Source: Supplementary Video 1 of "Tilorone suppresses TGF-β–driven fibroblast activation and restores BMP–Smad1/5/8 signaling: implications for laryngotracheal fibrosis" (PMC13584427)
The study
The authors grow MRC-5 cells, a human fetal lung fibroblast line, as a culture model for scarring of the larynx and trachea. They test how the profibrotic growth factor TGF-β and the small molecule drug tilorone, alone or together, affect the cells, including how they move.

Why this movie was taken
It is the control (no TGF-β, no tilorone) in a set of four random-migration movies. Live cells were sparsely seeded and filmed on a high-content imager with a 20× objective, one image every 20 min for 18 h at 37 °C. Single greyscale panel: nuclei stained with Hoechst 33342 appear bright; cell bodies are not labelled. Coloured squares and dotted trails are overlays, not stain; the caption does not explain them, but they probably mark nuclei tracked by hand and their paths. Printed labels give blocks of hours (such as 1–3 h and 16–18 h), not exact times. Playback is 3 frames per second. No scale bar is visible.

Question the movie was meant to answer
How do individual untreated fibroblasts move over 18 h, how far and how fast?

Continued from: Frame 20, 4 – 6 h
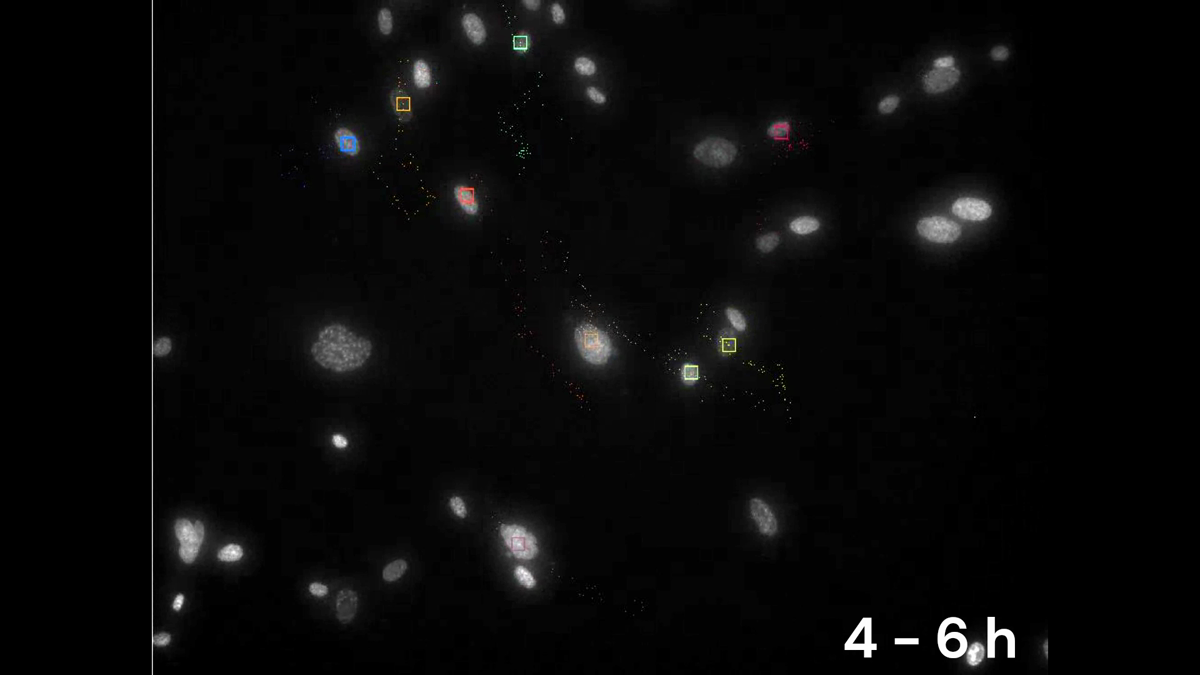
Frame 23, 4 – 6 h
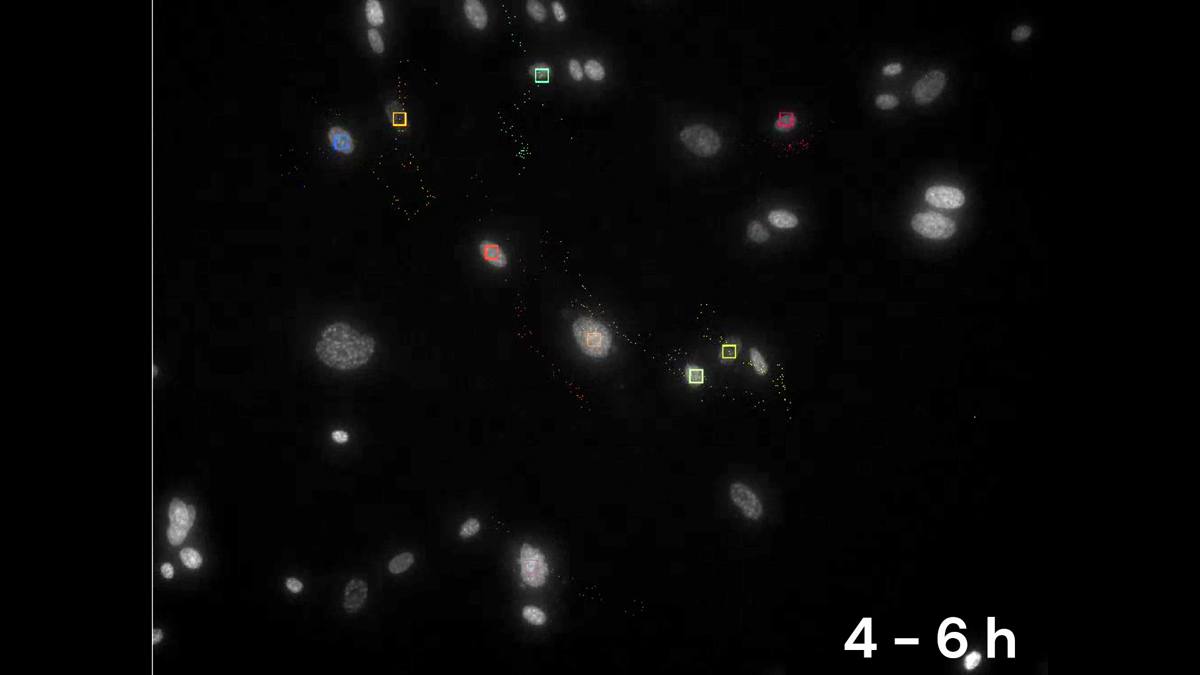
Fibroblasts are repeatedly passing one another without stopping, so contact inhibition looks weak or selective here. Just right of centre, the small-nucleus cell slips past the dim tracked nucleus and goes on beyond it, almost two nuclear lengths in all; its earlier stop was only a pause. At the top left, a bright nucleus covers about two and a half lengths, passing a smaller one that moves the opposite way. At upper right, the small-nucleus cell finally leaves the large nucleus's flank and draws alongside its former companion. Head-to-side meetings often inhibit fibroblasts less than head-on ones, and thin cells can also underlap; the unlabelled edges cannot show which applies.

In open space, the tracked cell up and left of the large central nucleus makes two steps of about one length each, consistent with a stable Rac-driven front. Below, the compact-nucleus cell resumes leaving the scalloped nucleus, which follows more slowly. At lower left, a bright nucleus instead closes on the lobed one, so meetings still vary.

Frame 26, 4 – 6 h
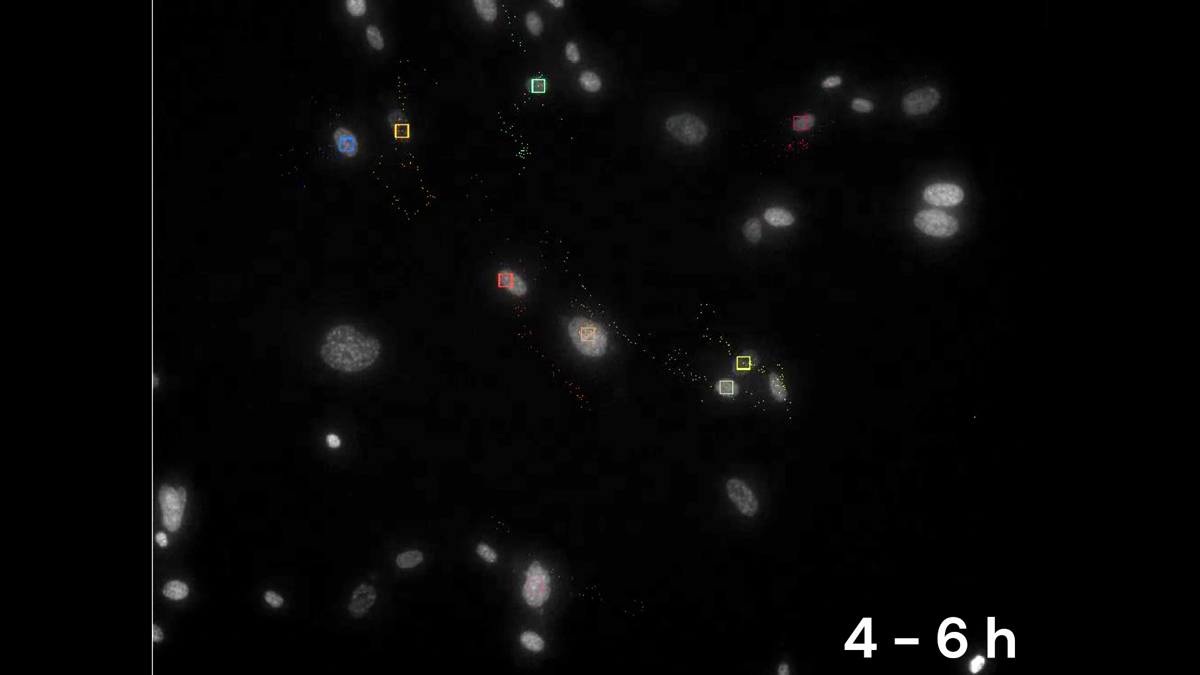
Three fibroblasts just right of centre are now heading the same way. The small-nucleus cell that slipped past the dim tracked one continues for about another nuclear length, and the two tracked cells behind it make most of their steps later, the rear one covering more than its own length. The large central nucleus barely moves, so this is not drift. The followers could be pulled through adhesions or guided by a shared path, but independent headings could also coincide.

At upper right, the leading small-nucleus cell covers about three of its lengths toward the tracked cell, which moves to meet it, while its companion lags. In the upper cluster, two adjacent nuclei part in nearly opposite directions, compatible with contact-triggered repolarisation.

At lower left, the bright nucleus that had closed on the lobed one retreats as a smaller cell passes it and takes its place. The lobed nucleus is now deeply notched at one end but still undivided, so bilobing or overlap remains open.

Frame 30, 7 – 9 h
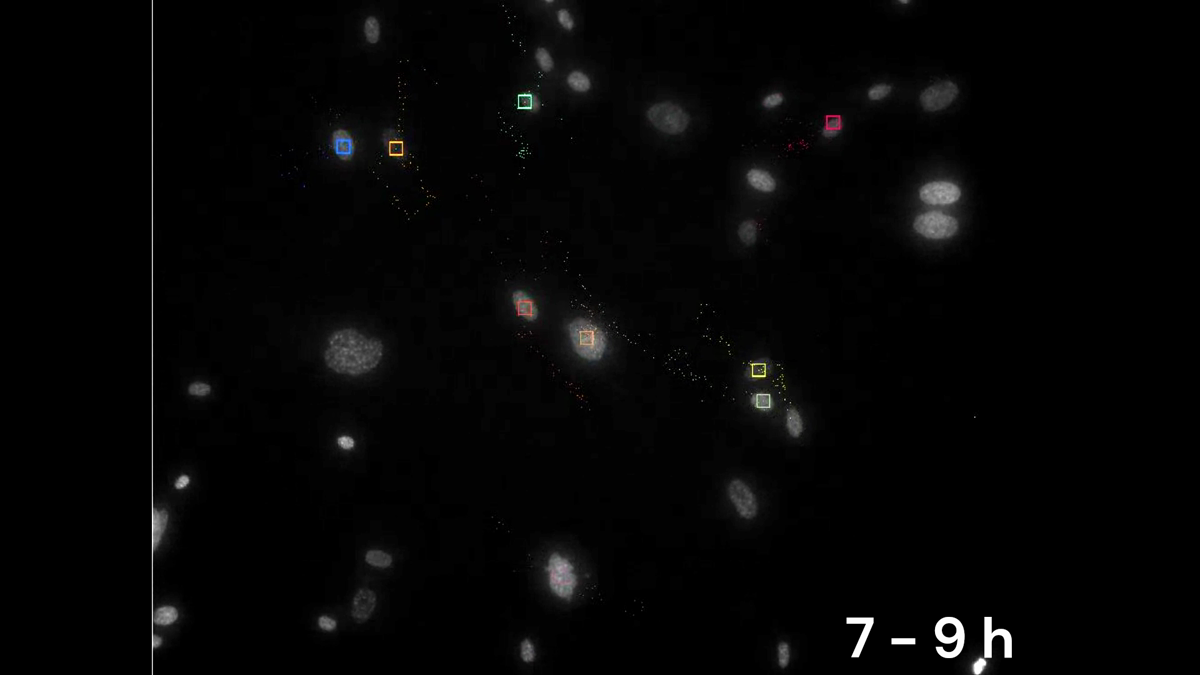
The trio right of centre keeps its shared heading, but not its order. The rear tracked cell covers about one and a half nuclear lengths, much of it early, and passes the dim tracked one, while the untracked cell ahead advances steadily by over one length. Shared direction now looks less like coincidence. Unequal speeds argue against towing in a fixed file, though a common path or adhesive contact remains possible.

Elsewhere, fibroblasts keep passing one another, supporting weak or selective contact inhibition. At upper right, the small-nucleus cell travels about three lengths past the tracked cell, which moves the opposite way; its former companion turns back toward the large nucleus, ending their joint run. In the lower centre, a small-nucleus cell slides along the scalloped nucleus's flank and beyond it, over four lengths in all. Such sustained travel suggests a persistent Rac-driven front, perhaps with cell overlap.

The tracked cell up and left of the large central nucleus keeps its heading but slows with each step as it draws near that nucleus. Its polarity persists while its pace falls, perhaps because the cells' unlabelled edges have met. The largest nucleus barely moves.

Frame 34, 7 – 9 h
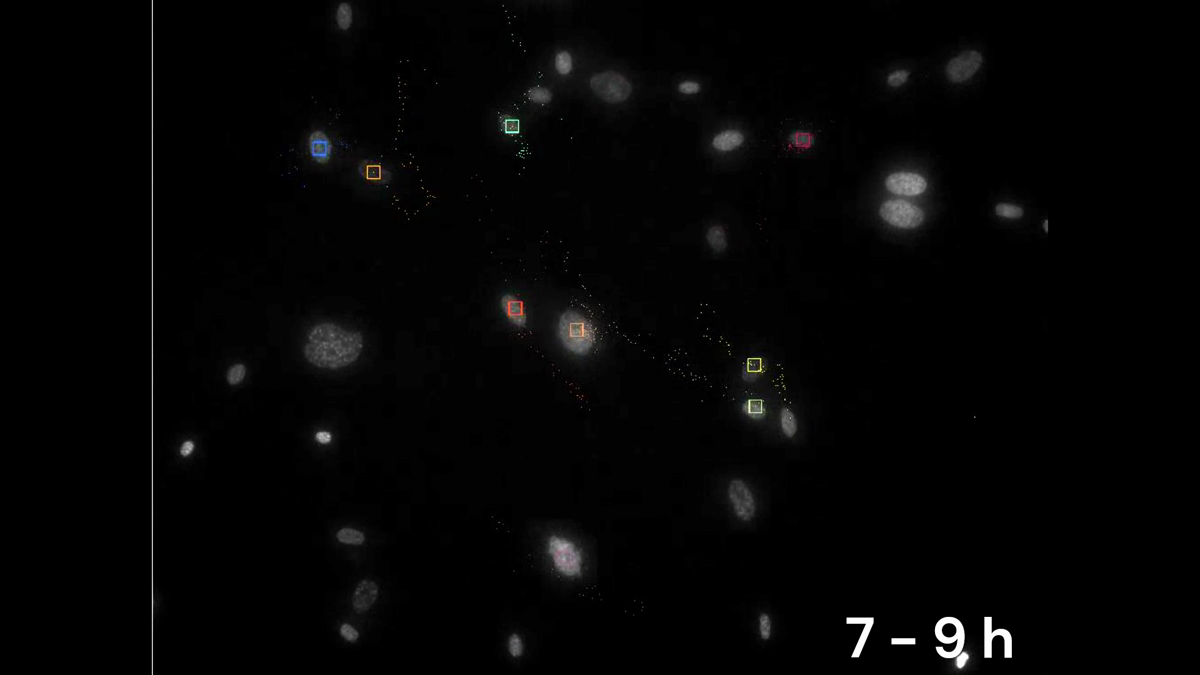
The trio right of centre has lost its joint run: all three fibroblasts now move only about half a nuclear length or less, and the two tracked ones spread slightly apart. Their shared heading was therefore temporary, which weakens the idea that one cell was leading the others.

At upper right, the small-nucleus cell keeps going, covering about three lengths of its own travel at a fairly even pace, as expected of a stable Rac-driven front. The tracked cell it passed turns back. The former companion and its large-nucleus neighbour go the other way, probably each with its own polarity. In the upper cluster, two neighbours slide past each other in opposite directions, again suggesting weak contact inhibition.

The bright adjacent pair moves as a unit, with spacing unchanged, so the cells may be adherent, or this may be one binucleate cell. Part of their step, and most of the largest nucleus's small shift, is probably stage drift, since many nuclei and a static bright body share the same displacement. Cells also enter at right and leave at left, so the field's membership is changing.

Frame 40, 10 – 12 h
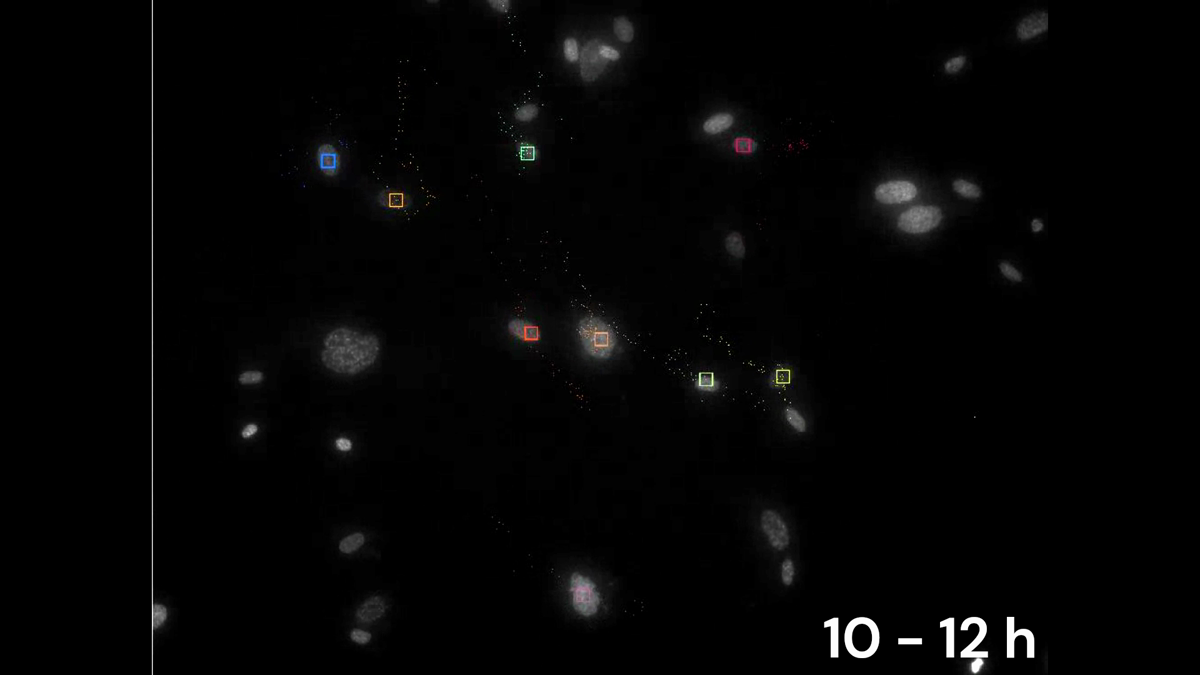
Fibroblasts are crowding together at several sites while the trio right of centre disperses. The rear tracked cell of that trio turns back toward the large central nucleus and covers about three nuclear lengths, fastest early, while its former companions barely move. Its front has therefore repolarised without drawing the others along.

At the top, a small-nucleus cell travels over five lengths until its nucleus lies across a large one, joined by another entering the field. Overlapping nuclei are the clearest sign yet that these thin cells can pass over or under each other. Lower right, a small-nucleus cell instead closes end-to-end on a larger nucleus and slows, compatible with contact restraining protrusion.

The bright pair no longer moves as a unit: one nucleus slides past its nearly fixed partner, favouring two cells, although nuclei can also rotate inside a binucleate cell. The largest nucleus and a bright body far from it shift equally, so stage drift adds to every uncorrected track.

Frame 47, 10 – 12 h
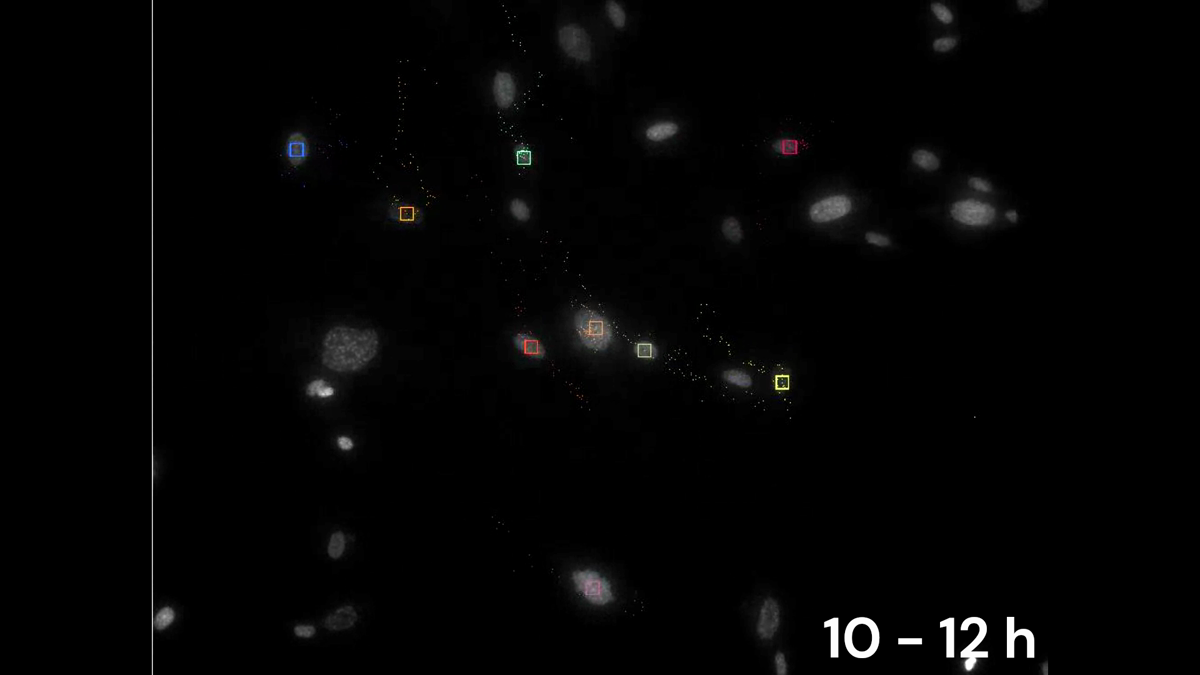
Several close fibroblast pairs are separating in opposite directions, as expected if contact makes cells repolarise. The bright pair of large nuclei parts from about one nuclear length to over three, settling that these were two cells, not one binucleate cell. At upper middle, the tracked cell and its bright neighbour do the same. The largest nucleus barely moves, so this is not drift.

Other meetings end in passing. A small-nucleus cell runs about five lengths past the bright pair at a steady pace, and another slides past a tracked cell near the top. The cell overlapping the large nucleus there also leaves, so contact inhibition still looks selective.

One of the trio now follows the returning cell: the untracked former leader turns and passes the dim tracked one, which stays put. Following this late and with no fixed spacing makes a shared path more plausible than towing.

At lower right, the end-to-end pair moves off together; the larger nucleus elongates and lurches late, probably as rear adhesions release. At left, two small nuclei converge below the largest.

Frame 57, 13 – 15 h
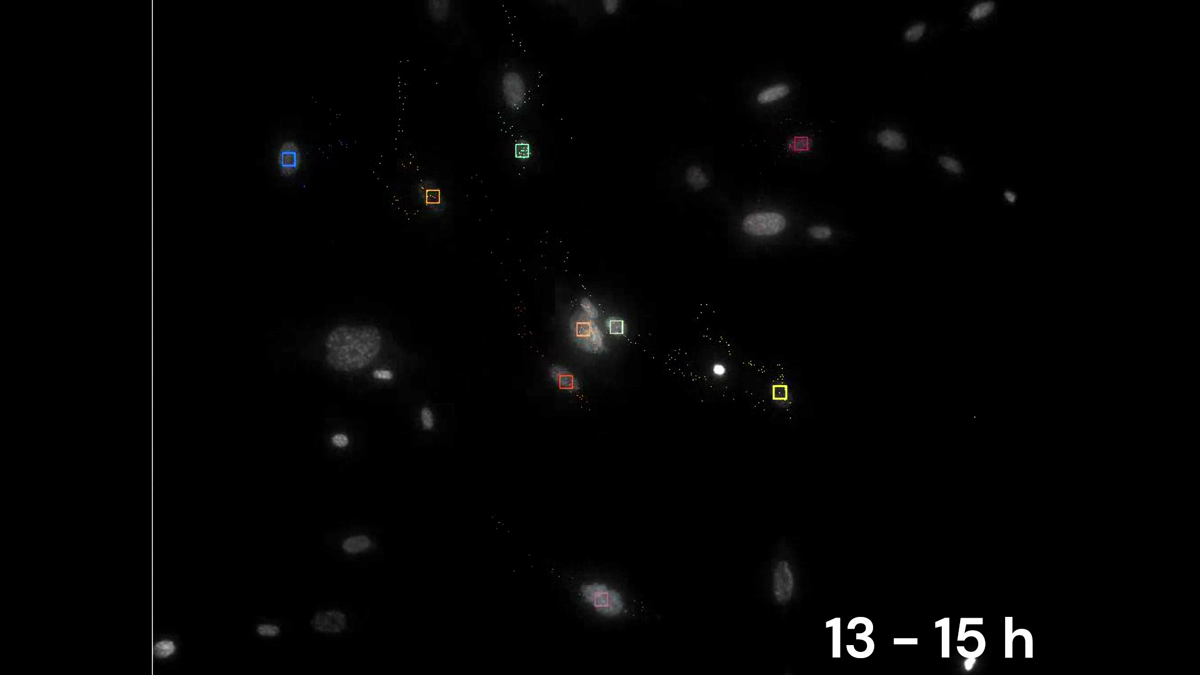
One fibroblast has probably begun to die. The untracked former leader of the trio, whose nucleus was an ordinary textured oval, condenses abruptly from one image to the next. Its chromatin then stays a single, intensely bright body that shrinks and rounds up without splitting. Mitosis remains possible, but lasting compaction without daughters favours pyknosis, probably apoptosis, in which caspase-driven DNA cleavage and histone changes collapse the chromatin. Hoechst illumination can damage DNA, so imaging stress may contribute. The tracked neighbour stays intact and barely moves.

Other cells keep migrating. A small-nucleus cell from above accelerates late onto the large central nucleus, and bright streaks there suggest overlapping nuclei, perhaps with folding of the large one. The returning tracked cell arrives at its flank.

At upper right, a large- and a small-nucleus cell travel together while a neighbour covers over three lengths the opposite way. Below the largest nucleus, the two converged cells separate again, consistent with contact-triggered repolarisation.

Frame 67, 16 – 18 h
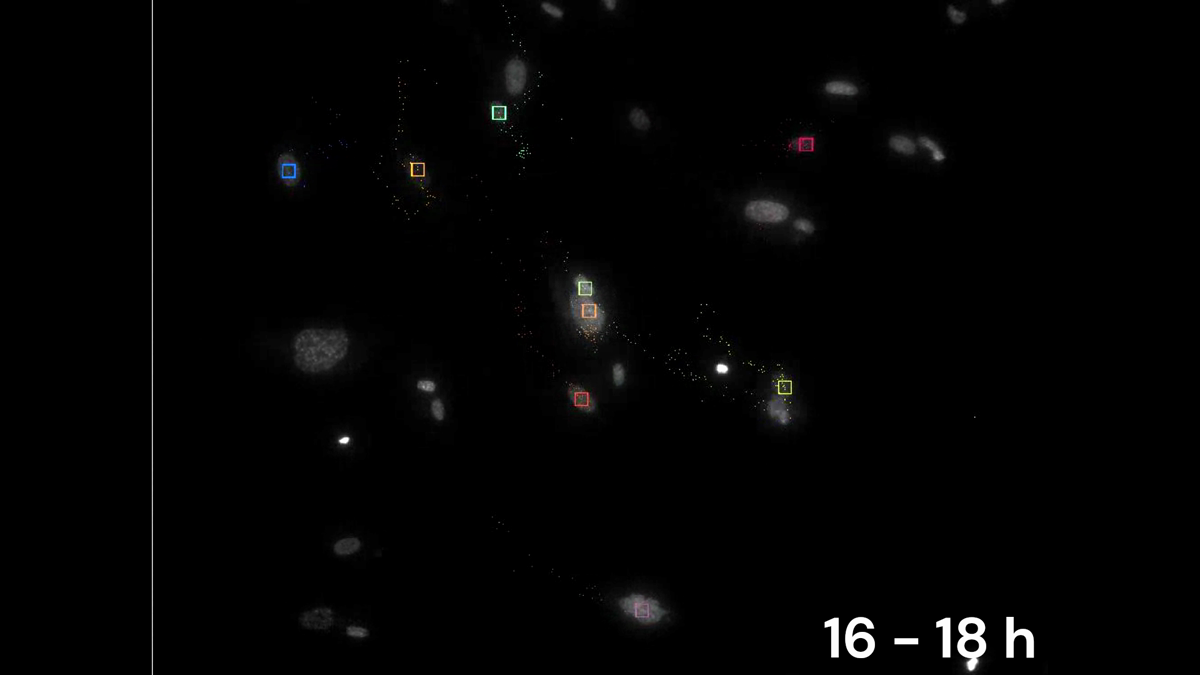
The condensed former leader is almost certainly dying: its chromatin has now stayed compact, undivided and nearly fixed for about four hours, far longer than metaphase usually lasts. A second nucleus, below the largest one, becomes smaller and brighter late in this interval, shrinking to about a third of its area within an hour. Death or early mitosis could explain that; separating daughters would decide.

Surviving fibroblasts keep moving. At lower right, a large-nucleus cell covers about four nuclear lengths, mostly by steady crawling toward the tracked cell. As it nears, its nucleus suddenly compacts to about a third of its area, slips back about half a length, then lunges up beside the tracked one and spreads again, only partly and with an irregular outline. Rear-adhesion release with myosin-driven recoil fits this, though early chromatin condensation cannot be excluded. The tracked cell first approaches, then reverses in the same image in which the nucleus compacts, and the two then slip back and advance together. Hidden cell edges have probably touched, and may be attached.

A small nucleus emerges intact from the far side of the large central one, whose bright streaks vanish. This favours cell overlap over folding. The returning tracked cell rounds the large nucleus's flank. The largest nucleus begins a slow, steady glide that its neighbours do not share, so its cell can move.

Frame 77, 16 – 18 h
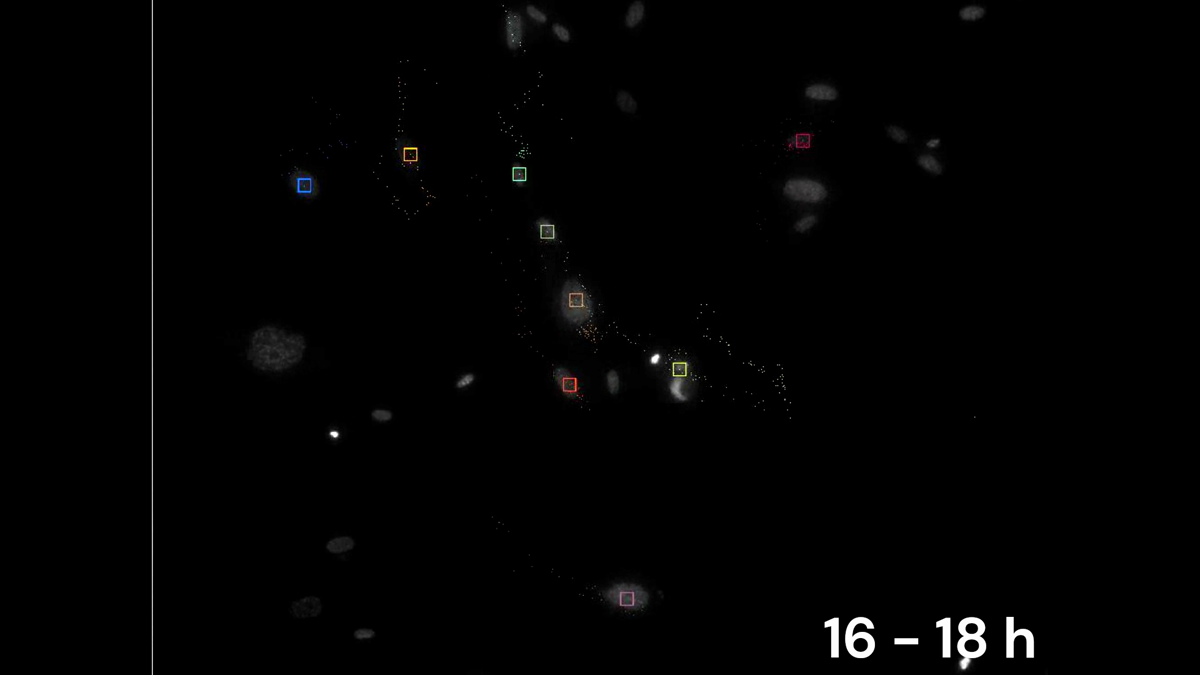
The dying former leader is now displaced along with two neighbours, which suggests the three are mechanically connected. After only small movements, the tracked cell, the irregular-nucleus cell beside it and the condensed body jump together toward the large central nucleus late in the interval. The large central nucleus hardly shifts, so this is not drift. Sudden rear-adhesion release with myosin recoil could drag the corpse through attachments. The irregular nucleus shrinks again and becomes a bright crescent, less than half its area at the start of the interval. Tension could bend it, but together with its earlier compaction this makes it a candidate for a third dying cell.

The second condensed nucleus, below the largest one, yields no daughters and stays compact, making death more likely than mitosis.

Elsewhere, cells keep migrating. The returning tracked cell leaves the large central nucleus intact by over two of its own lengths, extending its passage round that neighbour. Two small-nucleus cells below the largest nucleus separate in opposite directions, mostly late, as contact-triggered repolarisation would predict. The largest nucleus continues its steady glide, about two thirds of its own length, so that long-stationary cell is clearly motile.

